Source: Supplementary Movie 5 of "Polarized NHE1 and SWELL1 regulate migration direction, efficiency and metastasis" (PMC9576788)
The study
The authors use microchannels, optogenetics and mathematical modelling to test how the chloride channel SWELL1 and the ion exchanger NHE1 contribute to the migration of breast cancer cells in confined spaces.

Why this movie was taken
It tests what happens when SWELL1 is manipulated locally with light. One human MDA-MB-231 breast cancer cell is inside a narrow, collagen-coated microchannel lying horizontally. It expresses OptoSWELL1 (SWELL1 fused to Cry2-mCherry) and CAAX-CIBN-GFP, a membrane-anchored partner that Cry2 binds in blue light. Red is the mCherry signal, reporting where OptoSWELL1 is; the GFP is not shown. The yellow box marks the initial area of light stimulation, placed at the cell's leading edge, here the right end. Stimulation (488 nm, 1 s pulses every 10 s) is applied there throughout the movie. Single confocal view, 252 frames, about 10 s apart by the printed clock (min:sec), 00:00 to 41:50. Scale bar 10 µm.

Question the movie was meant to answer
When the leading edge is illuminated, does the distribution of SWELL1 along the cell change, and does the cell's movement change?

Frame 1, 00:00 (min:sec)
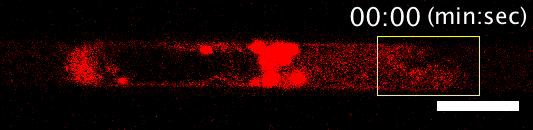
The system is one breast cancer cell squeezed into a narrow channel, where it may move partly by pumping water through itself. In the osmotic engine model, NHE1 brings sodium in at the front, usually coupled to chloride uptake, so water enters and the front swells. SWELL1 (LRRC8A), the essential subunit of the volume-regulated anion channel, lets chloride and organic osmolytes out; if it is concentrated at the rear, water leaves there and the rear shrinks, so the cell advances alongside its actomyosin machinery. Blue light should make Cry2 bind the membrane-anchored CIBN, trapping OptoSWELL1 where the light falls. Trapping it at the front tests whether the channel's position sets the direction of movement.

At the start the cell fills the channel's width and stretches about 50 µm. The long void that excludes OptoSWELL1 is probably the nucleus, with thin signal squeezed along its sides. Just ahead of it sits a saturated mass, probably Golgi, ER or other internal membranes holding overexpressed protein, rather than surface channel. OptoSWELL1 is also concentrated at the rear end, while the front holds only sparse, diffuse signal, so the cell starts with more at its rear tip than at its leading edge. mCherry shows where the protein is, not whether channels are open.

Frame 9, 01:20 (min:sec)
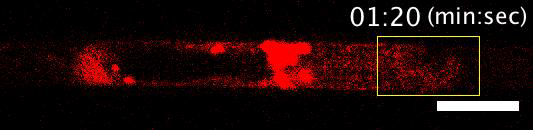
The cell is still moving toward its original front, but only its rear and middle advance. The rear end, the presumed nucleus and the membrane mass ahead of it all shift forward by about 1.1 µm in 80 s, roughly 0.8 to 0.9 µm/min, while the leading tip stays nearly where it was, so the cell shortens slightly. Rear retraction therefore continues, probably driven by actomyosin contraction and by ion and water loss through SWELL1, which remains concentrated there. The stalled tip could be an early effect of the light or just a normal pause in protrusion; this interval cannot separate them.

OptoSWELL1 has not clearly built up in the illuminated front. Its sparse signal there only rearranges, with a faint curved rim at the tip in the last frames that may be membrane-associated protein. A CRY2-fused enzyme reaches membrane CIBN within seconds of blue light in other cells (PMC9062429), but local enrichment of a membrane channel also needs more of it to arrive by diffusion or vesicle traffic, which probably takes longer.

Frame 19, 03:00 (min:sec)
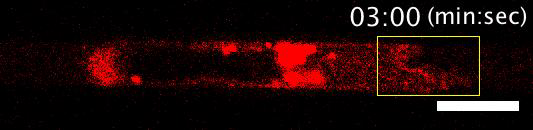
The cell is still migrating toward its original front, and its leading edge has resumed protruding. The tip first draws back by about 1 µm, then from about 01:50 pushes forward again by roughly 2 µm, mainly along one side wall. The earlier stall therefore looks more like part of a normal protrusion-retraction cycle than a lasting response to light. The rear and the membrane mass ahead of the presumed nucleus advance another 1 to 1.5 µm, close to their earlier speed, so front extension and rear retraction are roughly matched.

OptoSWELL1 remains concentrated at the rear. In the illuminated front it forms curved, shifting streaks, possibly membrane folds, without a convincing overall gain. Any recruitment is evidently still too small to overturn the rear bias, consistent with persistent forward movement. A small OptoSWELL1 spot appears ahead of the membrane mass at about 02:30; it may be a transport vesicle or one drifting into focus, but it does not travel toward the front.

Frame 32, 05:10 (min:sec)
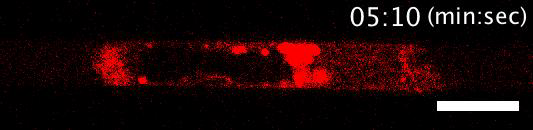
The cell's forward migration is faltering: its leading edge now withdraws and its rear nearly stops. The tip holds its position until about 04:00, then the protrusion along one side wall pulls back by roughly 2 to 3 µm, mostly by 04:30, and has not regrown by 05:10. The rear advances about 1 µm before 04:00 and then barely moves, while the membrane mass creeps forward by less than 1 µm, so the cell shortens. This retraction is larger than the earlier one.

If OptoSWELL1 trapped at the front were letting chloride and water out there, shrinkage at the tip and loss of forward drive would be expected. Reduced actin protrusion or weak adhesion could produce the same withdrawal. OptoSWELL1 still shows no clear net gain at the front, where its streaks mainly compact as the tip recedes, and it remains concentrated at the rear. The movement has therefore slowed without a visible reversal of channel polarity, and a light effect is plausible but unproven.

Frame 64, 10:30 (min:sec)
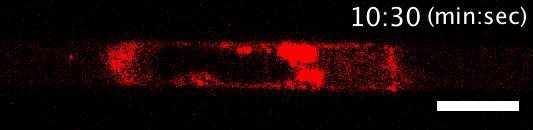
The cell is now being compressed from both ends rather than migrating. Its leading protrusion along one side wall shrinks back by about 3 µm, while its rear creeps forward about 1.2 µm, near 0.2 µm/min, well below its initial speed. The membrane mass stops advancing by about 09:00 and then drifts back by about 0.5 µm. The presumed nucleus, trapped between them, shortens by more than 1 µm, and an OptoSWELL1-bearing fold bulges in from one side wall and indents it. Slack plasma membrane or cytoplasm gathering beside the nucleus as the cell shortens could make this fold.

OptoSWELL1 at the illuminated front consolidates from loose streaks into a narrow, nearly straight band across the channel by 10:30, the first convincing local concentration there. Light-driven capture by membrane CIBN would produce this, but the total signal ahead of the membrane mass does not rise, so gathering of membrane as the tip collapses explains much of it. The rear pool persists almost undiminished, so polarity is reduced rather than reversed. Shortening from both ends fits osmolyte and water loss at front and rear, although continued actomyosin contraction with failed protrusion could also explain it; cell volume is not measured here.

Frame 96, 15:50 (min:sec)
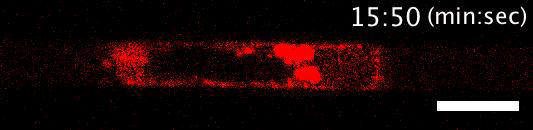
The cell has stopped advancing and may be beginning to reverse. Its leading edge withdraws another 2.5 µm or so: the faint remnant of the protrusion along one side wall fades after about 13:00, leaving a blunt front. The rear creeps forward by under 1 µm until about 14:00, then from 15:30 an OptoSWELL1-bearing bump appears about 1 µm outside it. The membrane mass drifts about 0.5 µm rearward over the interval. This is the first hint of outward movement at the old rear, though one small bump could be a transient bleb or protrusion. The fold that indented the presumed nucleus flattens by about 14:00, and its OptoSWELL1 spots slide along the side wall toward the old rear, so that flank is relaxing as the cell stops shortening.

OptoSWELL1 still marks the retreating front, but its band becomes patchier and weaker than at 10:30, so the earlier concentration has not grown and may partly have been gathered membrane. The rear pool looks more diffuse yet remains stronger than the front. Movement is therefore changing before any clear polarity reversal. Modest SWELL1 capture at the front may suffice to favour water loss there, but weakened actin protrusion or a spontaneous change in polarity remains possible.

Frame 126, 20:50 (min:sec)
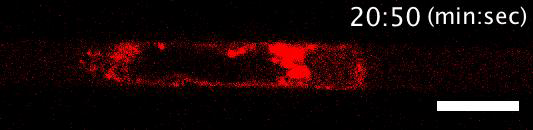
The cell has now reversed: its old rear protrudes while its illuminated front retracts. The bump seen at 15:50 did not last, but from 16:50 OptoSWELL1 spots reappear beyond the rear edge, flickering and each time reaching farther out. By 20:50 they lie in a tapered extension about 3 µm long, so the old rear is becoming a leading edge. The former front withdraws about 2 µm, mostly after 16:40, and the membrane mass and presumed nucleus follow by about 1 to 2 µm, which makes this whole-cell movement rather than an isolated bleb.

OptoSWELL1 still lines the illuminated edge at about the same strength as before, while the pool at the opposite end breaks into spots and loses roughly a quarter of its signal. The two ends are now near balance, mainly because the old rear is depleted rather than because the lit edge gains. Light-captured SWELL1 releasing chloride and water at the old front would fit this reversal, since losing the rear bias would remove the drive in the original direction. However, the new protrusion spreads and thins the old rear pool, so redistribution could partly follow the movement. The spots may be vesicles or membrane folds in the new protrusion.

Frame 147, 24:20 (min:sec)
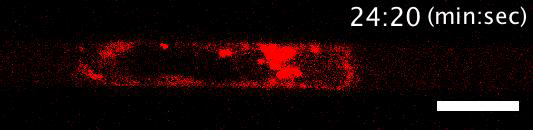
The cell keeps migrating in reverse, now as a coordinated whole. The illuminated old front withdraws about 1.4 µm and the membrane mass follows steadily by just over 1 µm. The presumed nucleus pushes about 2 µm farther into the old rear, more than the new leading tip gains (under 1 µm), so the cytoplasm in between is squeezed into the protrusion. At roughly 0.3 to 0.4 µm/min, this is slower than the original forward migration. The earlier tapered extension is filling with cell body and by 24:20 ends in a rounder edge, so the protrusion is being consolidated rather than withdrawn.

OptoSWELL1 brightens modestly along the illuminated edge into a curved, nearly continuous cap, while the opposite pool loses more signal and spreads, with its spots partly replaced by a rim. The lit end now holds somewhat more than the new front, so the original bias has tipped over, a few minutes after the movement did. Sustained light capture, with chloride and water leaving at this new rear, would fit, but membrane gathering and actomyosin contraction could contribute. The membrane mass separates again into two lobes, probably internal membranes deforming as the cell moves.

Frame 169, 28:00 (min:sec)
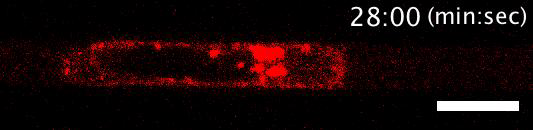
The cell continues its reversed migration at about 0.35 to 0.4 µm/min, with extension and retraction nearly balanced. The new leading edge extends about 1.7 µm in flickering steps spread over the interval. The illuminated rear creeps by about 0.4 µm until 26:10 and then withdraws another 0.8 µm, so cell length barely changes. The membrane mass and presumed nucleus move about 1.3 to 1.5 µm in the same direction, with a clear late step after 27:20. Protrusion running slightly ahead of rear retraction suggests a working front-rear cycle, not passive shrinkage.

OptoSWELL1 at the new front thins into a sparse, spotty edge, while a grainy cap persists at the illuminated rear. The lit end now holds about one and a half times as much, mainly because the opposite pool has dispersed. This would suit chloride and water loss at the new rear, but actomyosin could drive the same cycle. The membrane mass divides further and a small neighbouring spot separates from it, probably through internal membrane remodelling as the contents shift.

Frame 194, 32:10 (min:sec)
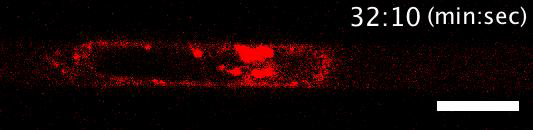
The cell keeps crawling away from the light at an unchanged pace, about 0.4 µm/min. Its new leading edge extends about 1 to 1.5 µm, nearly all by 30:40, then holds, while the illuminated rear withdraws about 1.6 µm at an even rate. The internal membranes also move about 1.6 µm and the front of the presumed nucleus advances nearly as far, so the contents travel together and cell length is nearly unchanged. An intermittent front with a steadily retracting rear means the rear and contents do not wait for each protrusion.

OptoSWELL1 still forms a curved band at the illuminated rear, but it becomes patchier rather than stronger. Spots near the new leading edge cluster at about 30:00, then disperse, so the rear bias stays modest. Reversed movement thus persists without further visible recruitment. Sustained SWELL1-dependent chloride and water loss could maintain it, although re-polarised actomyosin, once established, might do so too.

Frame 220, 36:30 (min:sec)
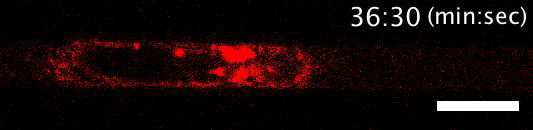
The cell keeps migrating away from the light, but its rear and contents now move while its leading edge stalls. The illuminated rear withdraws about 2.4 µm, already moving before 33:40, and the internal membrane mass follows by about 2 µm (near 0.5 µm/min), whereas the new leading edge flickers with little net gain, so the cell shortens by about 2 µm. The front of the presumed nucleus advances only about 1 µm, so the membranes behind press up toward it. Rear contraction, perhaps helped by water loss, is probably pushing the contents forward against a paused front.

OptoSWELL1 in the space between the presumed nucleus and the leading edge stays sparse and granular, with no clear gain, while a curved, grainy band remains at the rear. The illuminated rear still holds more, roughly 1.3 to 1.6 times the opposite end, so the modest reversed bias persists and matches the direction of movement. Light-captured surface channel, or re-polarised actomyosin, could sustain the rear retraction.

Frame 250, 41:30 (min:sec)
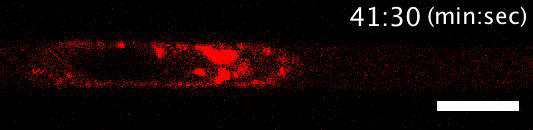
The cell continues its reversed migration, with its front again advancing in a burst and its rear following steadily. Its leading edge, stalled in the previous interval, resumes advancing and gains about 1.2 µm by 38:10, then creeps on to about 2 µm in total. The illuminated rear withdraws throughout, by about 0.8 µm by 38:10 and about 2.5 µm by 41:30. Cell length therefore barely changes. The presumed nucleus and internal membranes advance about 2 µm, near 0.43 µm/min, so the cell body is carried along rather than deformed.

OptoSWELL1 spreads more thinly at the new leading edge. The illuminated rear keeps a curved band until about 40:30 and then shows more scattered patches, but it still holds roughly one and a half times as much as the front. Near the end of the movie, reversal is sustained and the channel's bias is modestly toward the lit, trailing end, without strong, lasting accumulation in the light. SWELL1-driven water loss at the lit end remains plausible, but this single cell cannot exclude spontaneous repolarisation or actomyosin-driven movement.

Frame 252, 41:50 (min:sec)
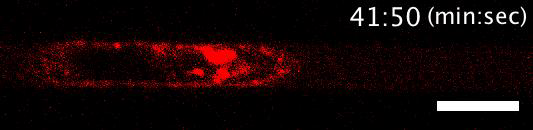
The cell does not change direction or visibly repolarise in these last 20 s. The internal membranes shift by only about 0.1 µm toward the new leading edge, as expected at the existing reversed speed, and both cell ends vary only within frame-to-frame flicker. One small OptoSWELL1 spot along the side wall beside the presumed nucleus moves about 0.5 µm the same way, faster than the cell body, so it may be a vesicle or membrane patch sliding along the cortex.

The movie thus ends with the cell still migrating away from the light and the original OptoSWELL1 rear bias modestly reversed, with patchy signal at both ends but more at the lit one. Movement did change, and the distribution shifted mainly through loss of the old rear pool, while the lit edge kept its early, modest concentration. Chloride and water loss through captured SWELL1 could have tipped the cell's polarity, but proving this needs unlit and channel-lacking controls, plus measurements of channel activity or local volume.

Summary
In the osmotic engine model, a confined cell takes up ions and water at its front and loses them at its rear (PMC10903498), where SWELL1 would release chloride, while actomyosin also drives movement. This cell began just under 50 µm long, with OptoSWELL1 concentrated about twofold at its rear, and advanced at roughly 0.8 to 0.9 µm/min. By 05:10 its leading edge was withdrawing and its rear had nearly stopped. Between 05:10 and 15:50 the front kept collapsing, the cell body stalled, and the presumed nucleus shortened and was indented by a transient side-wall fold. From about 16:50 the old rear protruded, and by 20:50 the membrane mass and presumed nucleus were following. The cell then migrated in reverse at about 0.3 to 0.5 µm/min until 41:50, with an intermittent front and a fairly steady rear. OptoSWELL1 gathered at the lit edge as the tip collapsed; the old rear pool then dispersed from about 16:00 to 28:00, leaving a modest bias toward the lit, now trailing, end. Chloride and water loss through light-captured SWELL1 could have tipped the polarity, but channel activity, water flow and actomyosin were not measured.

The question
Both change. Movement: the cell advances between 00:00 and 05:10, has reversed by 20:50 and is still reversed at 32:10 and 41:50. Distribution: the lit end holds about half as much OptoSWELL1 as the opposite end at 00:00, about 0.7 times as much at 15:50, about the same at 20:50, and roughly 1.3 to 1.7 times as much from 28:00 to the end. Most of this reversal is loss from the old rear, whose signal falls by about 60%; the lit edge gains only modestly, and early. Uniform bleaching would not change the ratio, but spreading, membrane gathering and a single optical plane could. In the study's unlit cell expressing SWELL1-GFP, the rear stays about twice as strong as the front and the direction is kept for two hours, so such a loss is not inevitable in confinement. That is one cell with a different construct, so this movie alone cannot show that light-driven recruitment caused the reversal.

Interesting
First, reversal took 15 to 20 minutes, although CRY2 reaches membrane CIBN within seconds in other cells (PMC9062429), and the cell turned before the lit end came to hold more channel. Polarity may need only loss of the rear bias, or time to rebuild actomyosin and adhesions. The delay and order are clear; their cause is not. Varying the light dose while imaging actin, myosin and chloride would test this. By 20:50 the edge had also left the initially marked box, so unless the light followed it, the reversed state outlasted direct stimulation. Switching the light off would test such memory.

Second, the cell had shortened to about 35 µm by 14:30, before it reversed, and ended near 32 µm. I am confident of the shortening, but it could reflect lost volume or only a withdrawn protrusion. Volume imaging with and without SWELL1 would distinguish these.

Third, the membrane mass fragmented but stayed on the same side of the presumed nucleus, ending behind it. Reversal may therefore not require the organelle axis to flip. I am moderately sure; Golgi, centrosome and nuclear markers would test it.

